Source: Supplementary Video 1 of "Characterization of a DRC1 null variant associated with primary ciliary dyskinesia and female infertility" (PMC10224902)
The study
The authors examine a woman with clinical features compatible with primary ciliary dyskinesia (a disease of motile cilia) and infertility, homozygous for the nonsense variant c.352C>T in DRC1, which encodes a part of the nexin-dynein regulatory complex of the ciliary axoneme. They study her nasal cilia by high-speed video, electron microscopy and expression analysis, and also assess her family.

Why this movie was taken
It is one of four example clips of the patient's ciliated cells used to illustrate ciliary beat patterns. Cells were brushed from the nose, placed in Medium 199, kept at 37°C until analysis, and filmed on an inverted microscope at 300 to 400 frames per second. Clusters of ciliated cells free of mucus were selected. Single panel, transmitted light; no fluorescent marker is described. No clock or scale bar is visible in the frames supplied; playback speed and pixel size are not stated.

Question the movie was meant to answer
Do the cilia along the edge of this cell cluster move, and if so, with what pattern, amplitude and coordination?

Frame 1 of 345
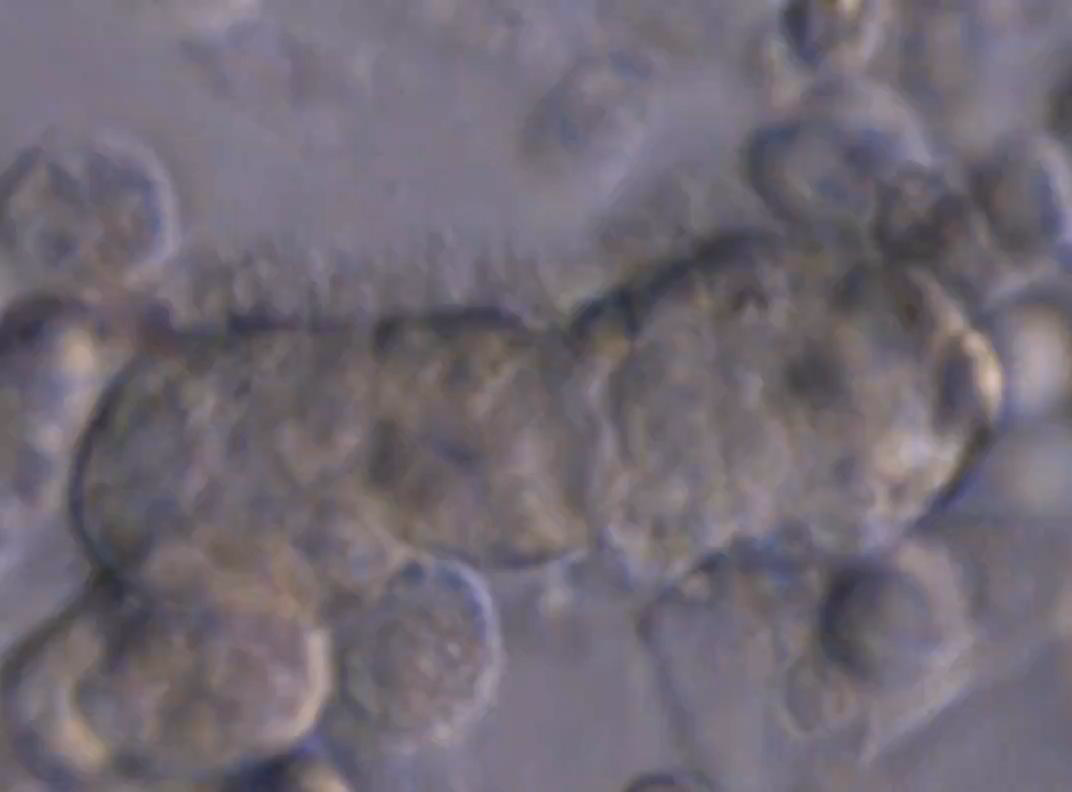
This is a strip of nasal airway epithelium, several cells still joined side by side, with their apical surfaces forming one continuous border from which a fringe of motile cilia projects into the medium. The rounded cells around it are probably epithelial or inflammatory cells loosened by brushing. In a healthy multiciliated cell, axonemal dyneins slide neighbouring microtubule doublets past one another, and the nexin-dynein regulatory complex links those doublets and helps convert sliding into a controlled bend. Hundreds of cilia per cell, beating slightly out of phase, then sweep mucus along. DRC1 is needed to assemble that complex. In other patients, its loss has left many cilia moving but stiff, with a reduced bending amplitude, so the test here is how far and how coordinately these cilia bend, as well as whether they move.

At this instant the cells have kept their ciliated border: fine, mostly upright shafts stand above the dark apical edge, clearest over the flatter stretch of the strip and hazier over the bulging cells beside it. Ciliogenesis has therefore produced cilia of substantial length. Their upright posture could mean rest, stiffness or one phase of a beat; a single frame cannot distinguish these.

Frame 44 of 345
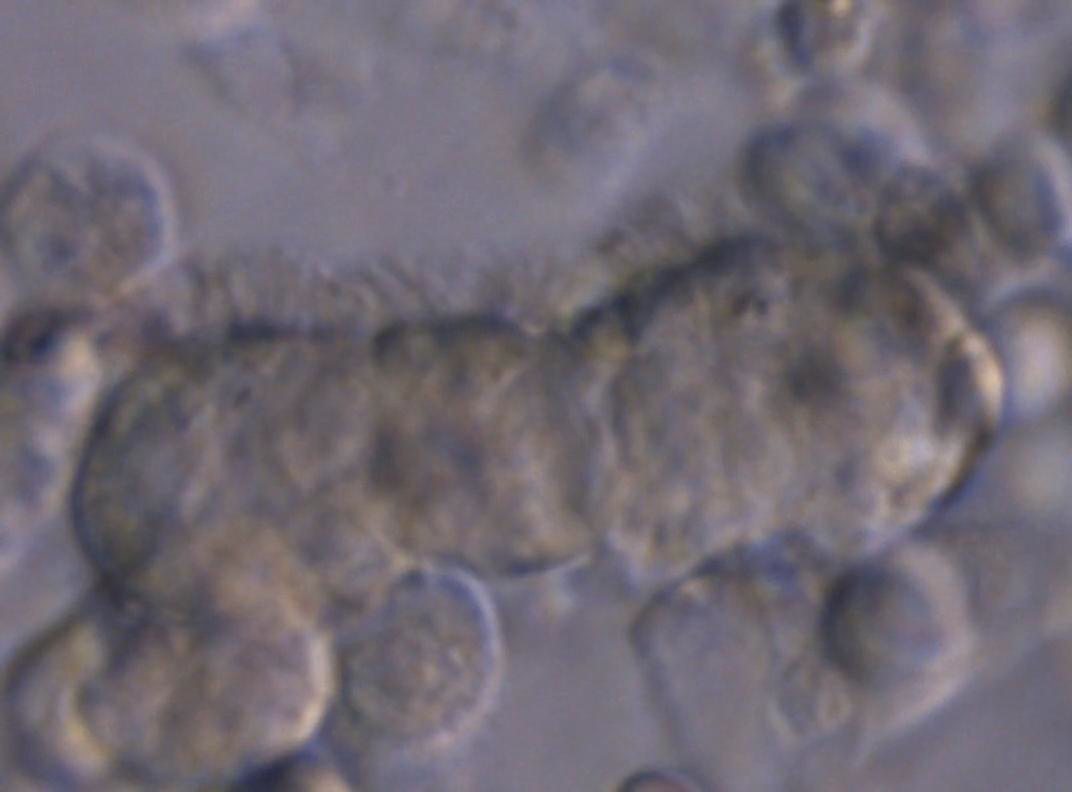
The cilia are beating, and their dynein motors produce enough force to rock the epithelium they stand on. The flatter end of the strip swings toward and away from its ciliated side through about a fifth of a ciliary length, cresting near frames 15 and 35, roughly 20 frames apart, while the bulging end moves only about a third as far. The cilia change posture with the same period after this rocking is discounted, so the swing probably follows the beat and the bulging end is probably held by an attachment.

Over the flatter cells, upright shafts give way around frames 15 to 17 and again 35 to 37 to a lower, dark-tipped row, which appears to shift toward the free end over the next few frames. At frame 44 a patch near the middle leans toward the free end. Neighbouring cilia therefore act together, possibly as a short travelling wave. The lowered tips suggest some bending of the distal shaft, or bending toward or away from the viewer, but none folds down to the cell surface as in a full recovery stroke. A reduced bend, as expected with weak nexin-dynein links, fits this, though the viewing angle could hide part of it.

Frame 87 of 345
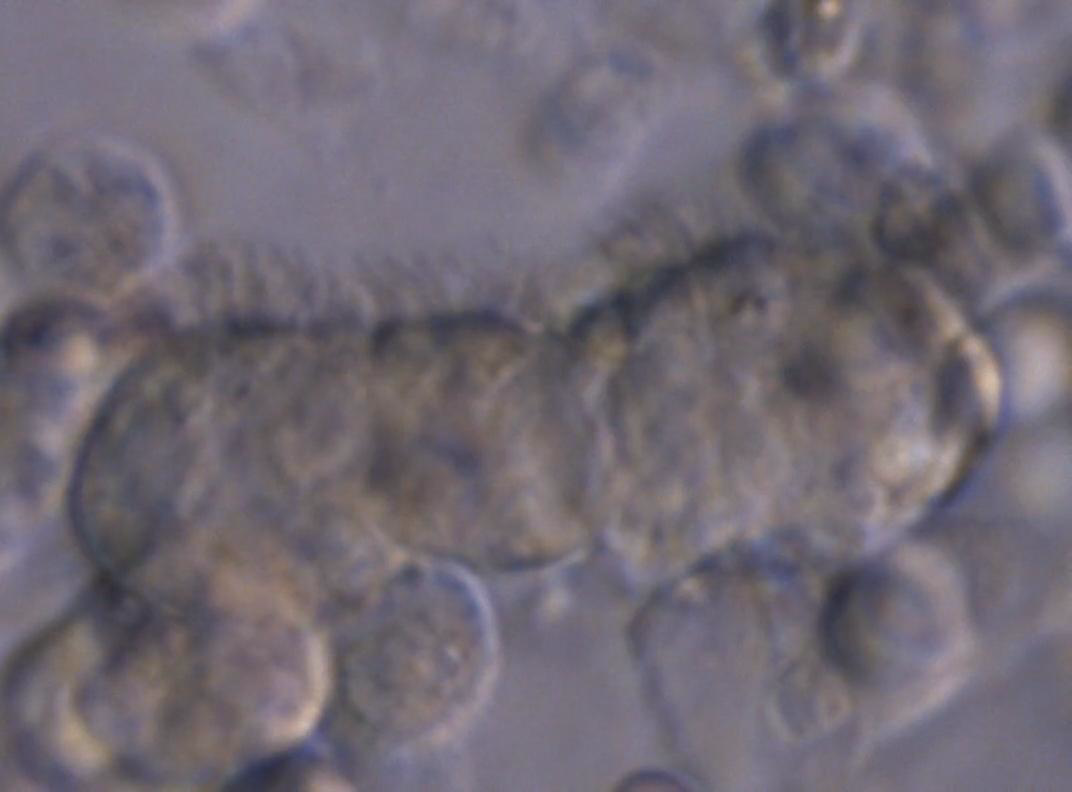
The cilia keep beating and the strip keeps rocking with them, over much the same distance as before. The flatter end crests near frame 55 on the same slow rhythm, but from about frame 69 each swing takes only about 8 to 10 frames. The size of the swings does not change, and the authors' other motile clips speed up at a similar point, so this is probably a change in the time between frames and not a faster beat.

Around frames 54 to 56, the tips over the flatter cells again form a low, dark row, then stand up as separate shafts. The repetition once per swing makes this a phase of the beat. Averaged along these cells the fringe stays almost constant in height, and no shaft lies down on the apical membrane. The beat is therefore shallow in this view but not rigid: dynein still generates sliding, and some of it becomes curvature. A beat directed toward the viewer would look shallower than it is.

The rounded cells attached to the strip ride with it, so their motion shows force and does not measure ciliary flow.

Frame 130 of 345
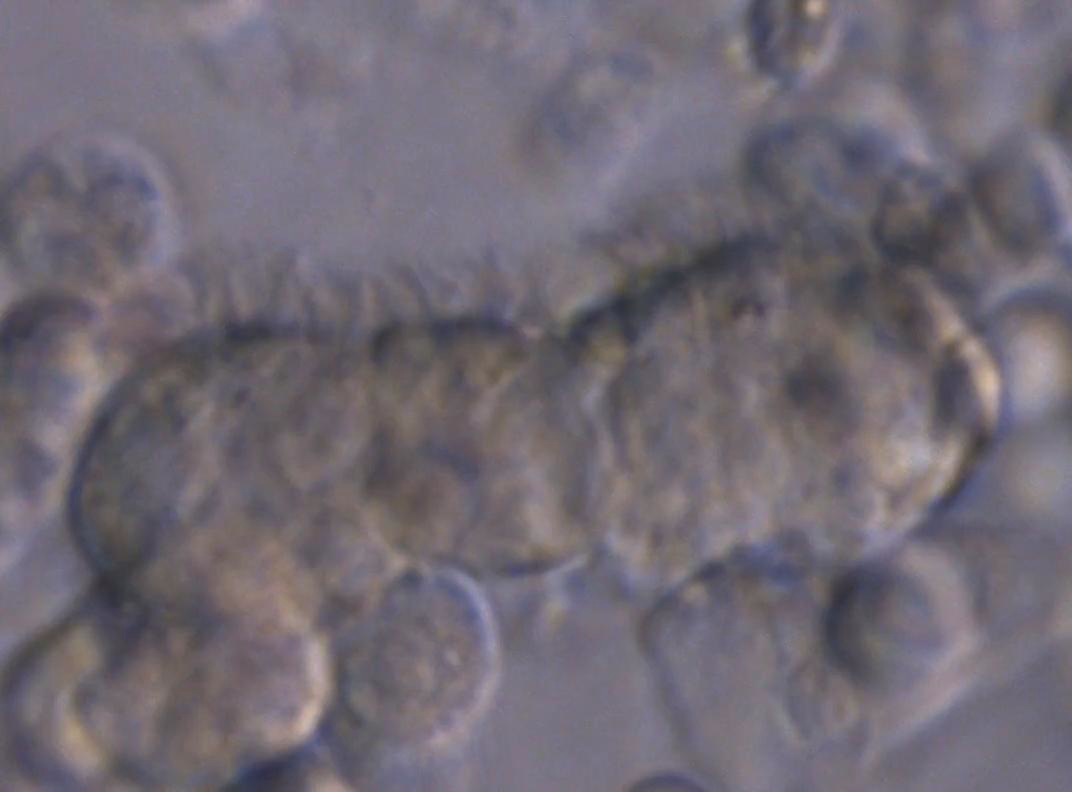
The cilia go on beating without slowing or stopping, so dynein activity is sustained, and they keep rocking the strip. Its flatter end swings through about a fifth of a ciliary length, dipping near frames 98, 107 and 126, and the rounded cells attached to it follow. The small cell body against the end of the ciliated border also shifts back and forth, probably pushed by cilia on the strip or bearing its own.

Over the flatter cells at frame 130, the shafts stand out as separate, mostly straight rods with differing tilts. Denser, lower tufts appear there at the dip near frame 126, so the straight rods are one phase of the cycle. Tips still stay well above the apical membrane, which fits sliding that is only partly converted into curvature, though a clip alone cannot identify the missing axonemal part.

A refractile cell beyond the bulging end drifts toward the flatter side by roughly a sixth of a ciliary length. Fluid driven by cilia could carry it, but the pale cell above the fringe stays put, so effective transport is not established.

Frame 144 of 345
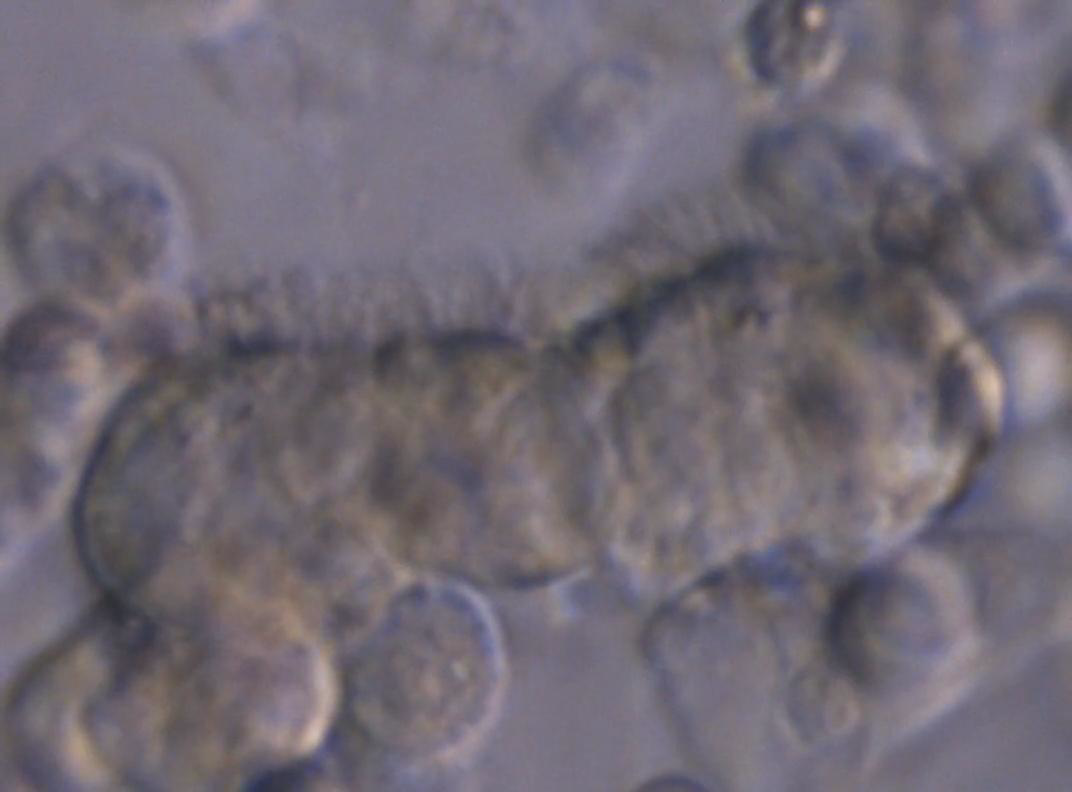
The cilia now drive one of the strip's largest swings, so their dynein motors produce usable force even though the bend stays small. The flatter end dips near frame 135, returns, then dips further by frame 144, ranging over about a quarter of a ciliary length and carrying the attached rounded cells with it. The far edge of the bulging end moves only about a quarter as far, which argues against stage vibration and suggests that end is anchored. The push probably comes from beating cilia on the strip or on neighbouring cells, and some apparent shift of the tips must be discounted as rocking.

At the deepest dip, the cilia nearest the free end form a lower row of dark tips, although those farther along stay tall. Over the bulging cells the shafts resolve as near-parallel, slanted rods, suggesting local alignment. The lowered tips imply some bending or tilting together, but none reaches the apical membrane, so a low-amplitude beat remains the best reading. Beat frequency cannot be calculated without the true frame timing.

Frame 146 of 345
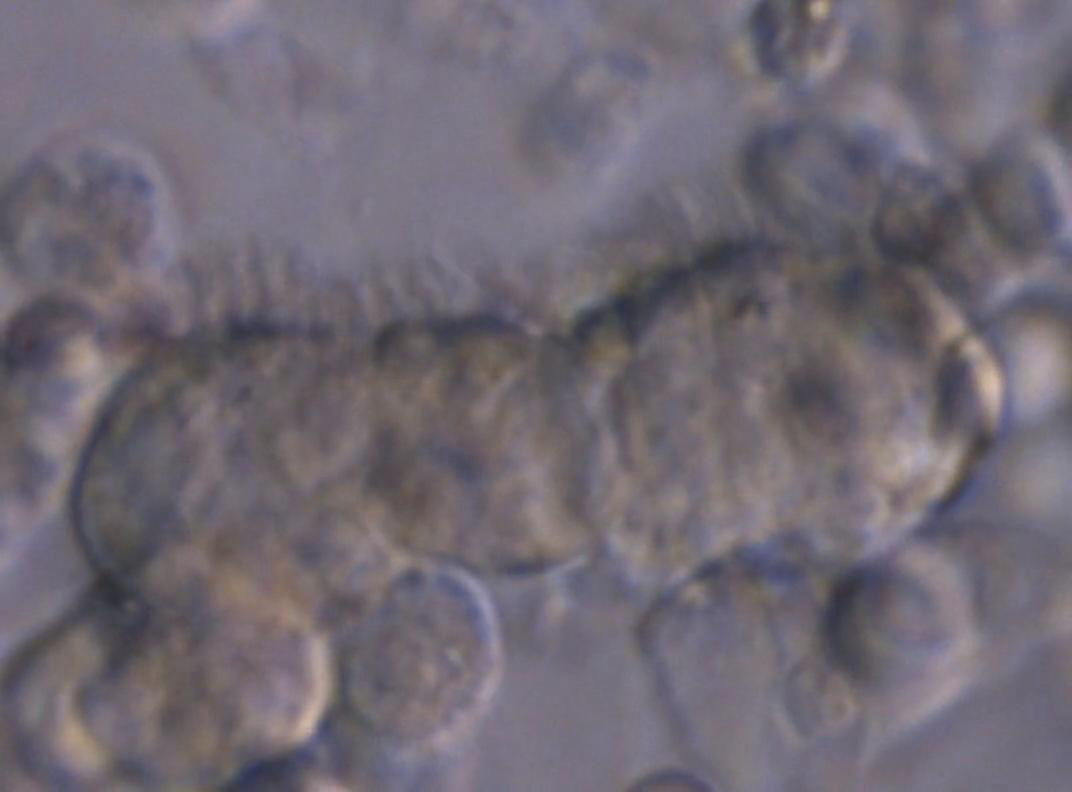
The strip is swinging back: its flatter end, which had dipped, rises toward the ciliated side by about a fifth of a ciliary length over two consecutive frame steps and carries the attached rounded cells along. The bulging end follows by a fifth to two-fifths as much, which supports the idea that the strip pivots about an attachment there. The return is probably elastic recoil, a change in the net push from beating cilia, or both. A pale cell lying free above the fringe shifts slightly in the same direction, so moving fluid may also contribute; the strip's own cilia need not be the only source.

Relative to the rising apical membrane, the cilia nearest the free end straighten from a low, dark-tipped row into separate, nearly upright shafts that stand slightly taller. A patch closer to the middle stays low at the same moment, so neighbouring patches are at different phases of the beat. Over the bulging cells the slanted rods become less distinct, through tilting or a change of focus. Lowering and straightening within so few frames shows an active bend, still shallow because the tips remain clear of the cell surface.

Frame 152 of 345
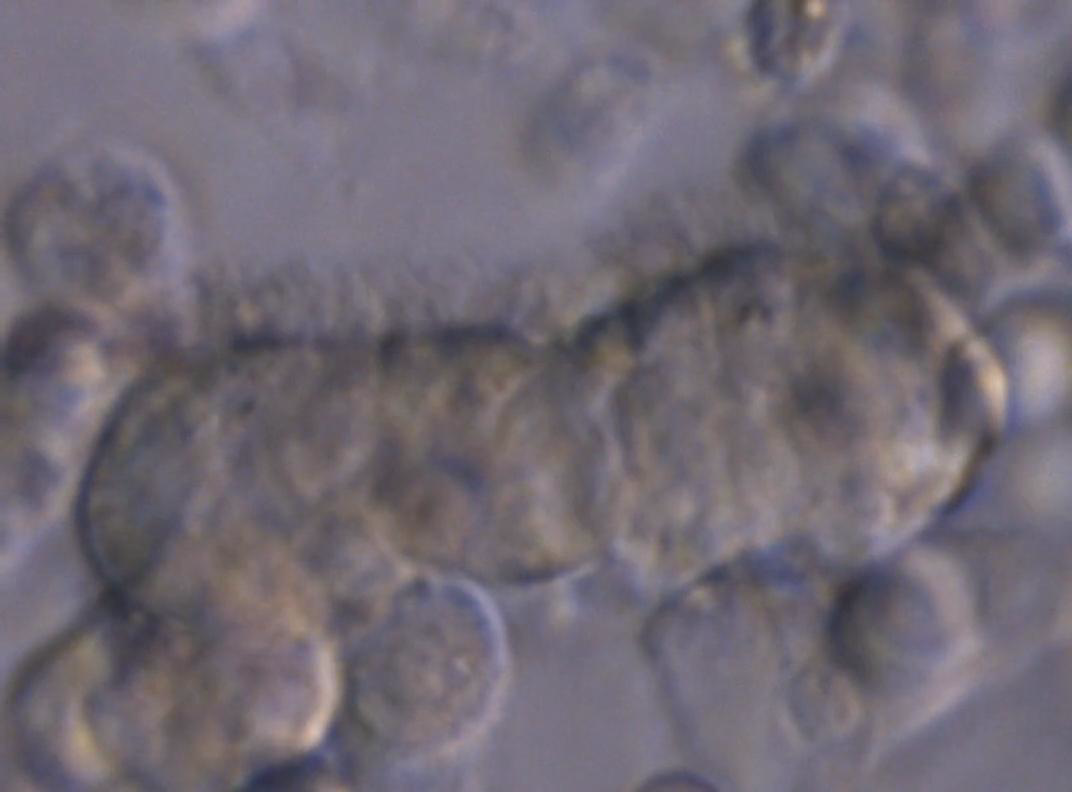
The strip is rocking back again: its flatter end dips away from the ciliated side, gradually at first and more strongly in the last step, and shifts slightly toward the bulging, better-anchored end. The rounded cells touching it move the same way, so they behave as one loosely tethered cluster. The pale free cell above hardly shifts this time, which weakens my suggestion of moving fluid and points instead to fluctuating force from cilia on the cluster, balanced by elastic attachments.

Over the middle of the strip, shafts visibly curve at frames 147 to 151, arching toward the free end before giving way to a hazier fringe by frame 152. These cilia therefore retain bending along the shaft and do not only pivot as straight rods. The arches still rise well above the apical membrane, so no full recovery stroke is seen. Over the bulging cells, slanted shafts reappear and then blur into a fine, even fringe. Because this posture recurs, cyclic tilting is likelier than a lasting change of focus. Dynein-driven sliding is producing some curvature, but in this view only a modest amount.

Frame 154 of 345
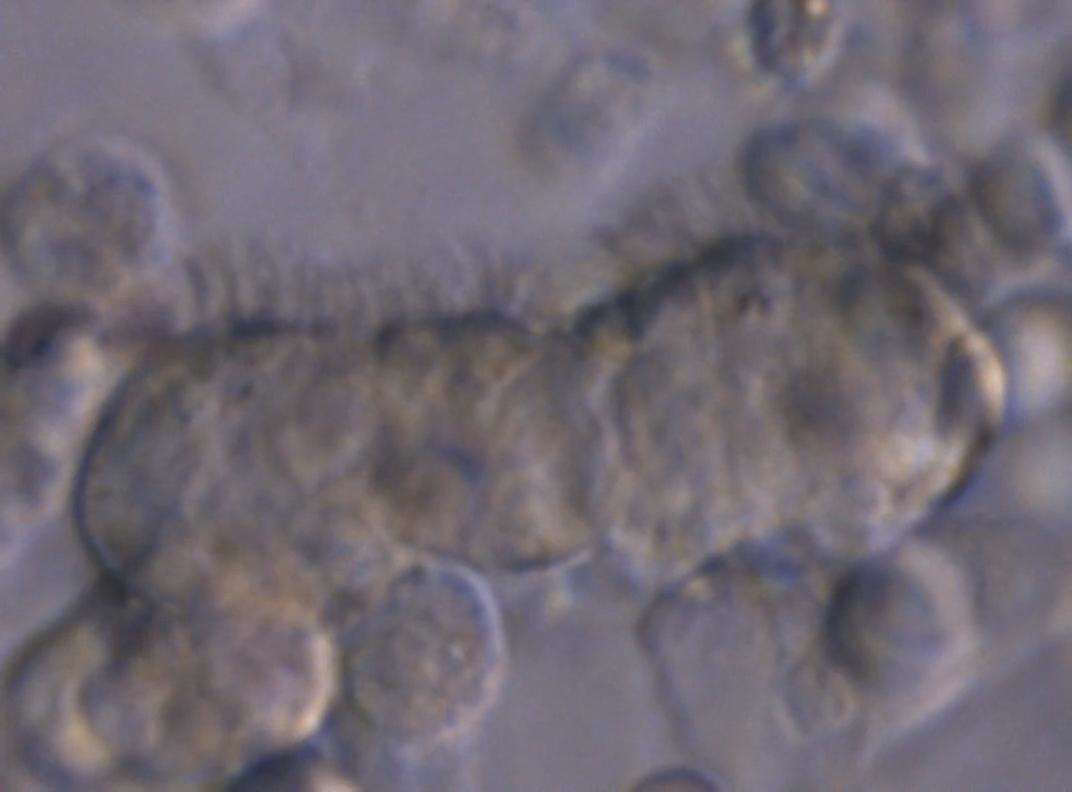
The strip reverses again. Its flatter end stays dipped through the first step, then rises quickly toward its ciliated side by almost a fifth of a ciliary length, carrying the attached rounded cells with it while the bulging end moves much less. This hold and return fits a cluster tethered near one end, pushed by its cilia and pulled back elastically.

The cilia over the flatter cells change from a hazy fringe to separate, nearly upright, straight shafts as the strip rises. The haze persisted while the strip was almost still, so blurring by the strip's motion does not explain it; a different ciliary posture or a slight focus change could. Over the bulging cells, slanted shafts sharpen at the same step, whereas in an earlier upswing they grew less distinct as their neighbours sharpened. Two upswings are too few to decide whether the regions keep a fixed phase relation. Tips again stay well above the apical membrane, so the beat remains shallow, and the straight shafts show one phase of it.

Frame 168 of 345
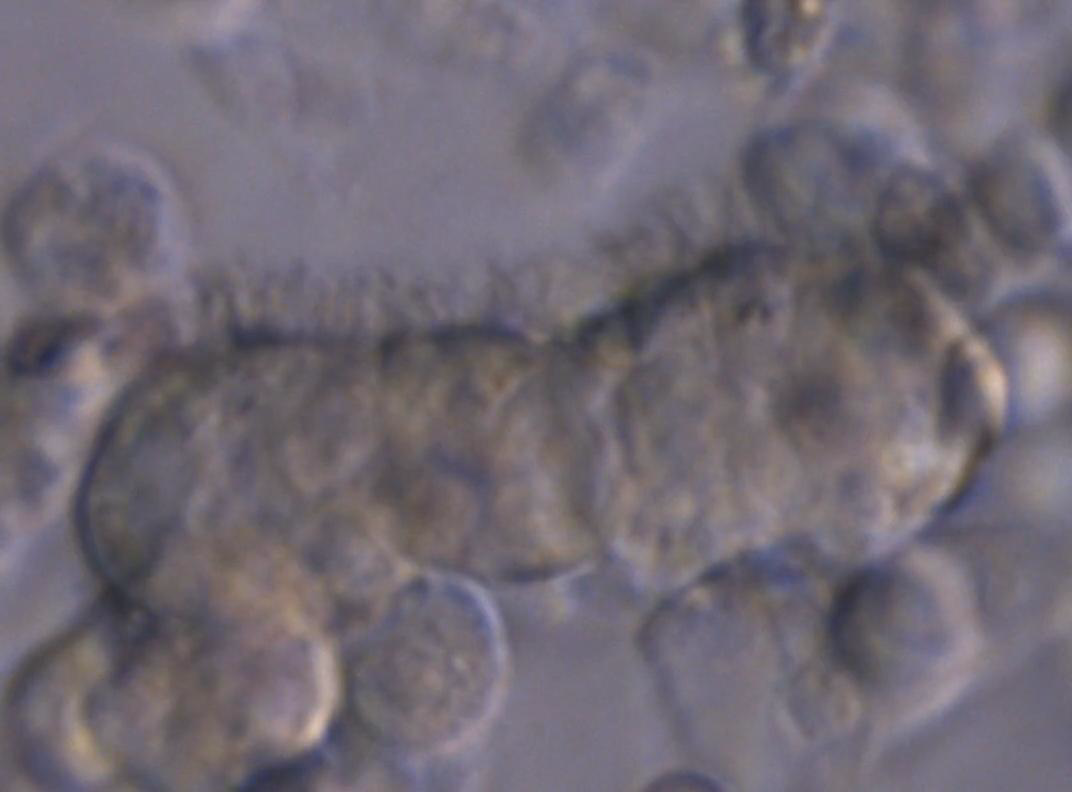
The strip completes one rocking cycle and starts another, so its cilia are probably pushing rhythmically, not in random bursts. Its flatter end dips around frames 159 to 160, rises to a crest near frame 163, then dips again by frame 168, while the bulging end moves less and the attached rounded cells follow. Crests come about eight frames apart. The cilia themselves repeat their posture with nearly the same period after the rocking is discounted, so the force probably follows the ciliary beat. The true frame timing is unknown, so this is not a beat frequency.

At both dips, the cilia over the flatter cells form short, distinct tufts, some with tilted tips, compared with the taller, straighter shafts at frame 154. At the crest at frame 163, shafts near the free end stand up while a patch beside them is low, so a low fringe is not confined to the dips. Many cilia must act together to move the strip, but patches of them are at different phases. Tips still stay well above the apical membrane, which supports a regular beat of small amplitude.

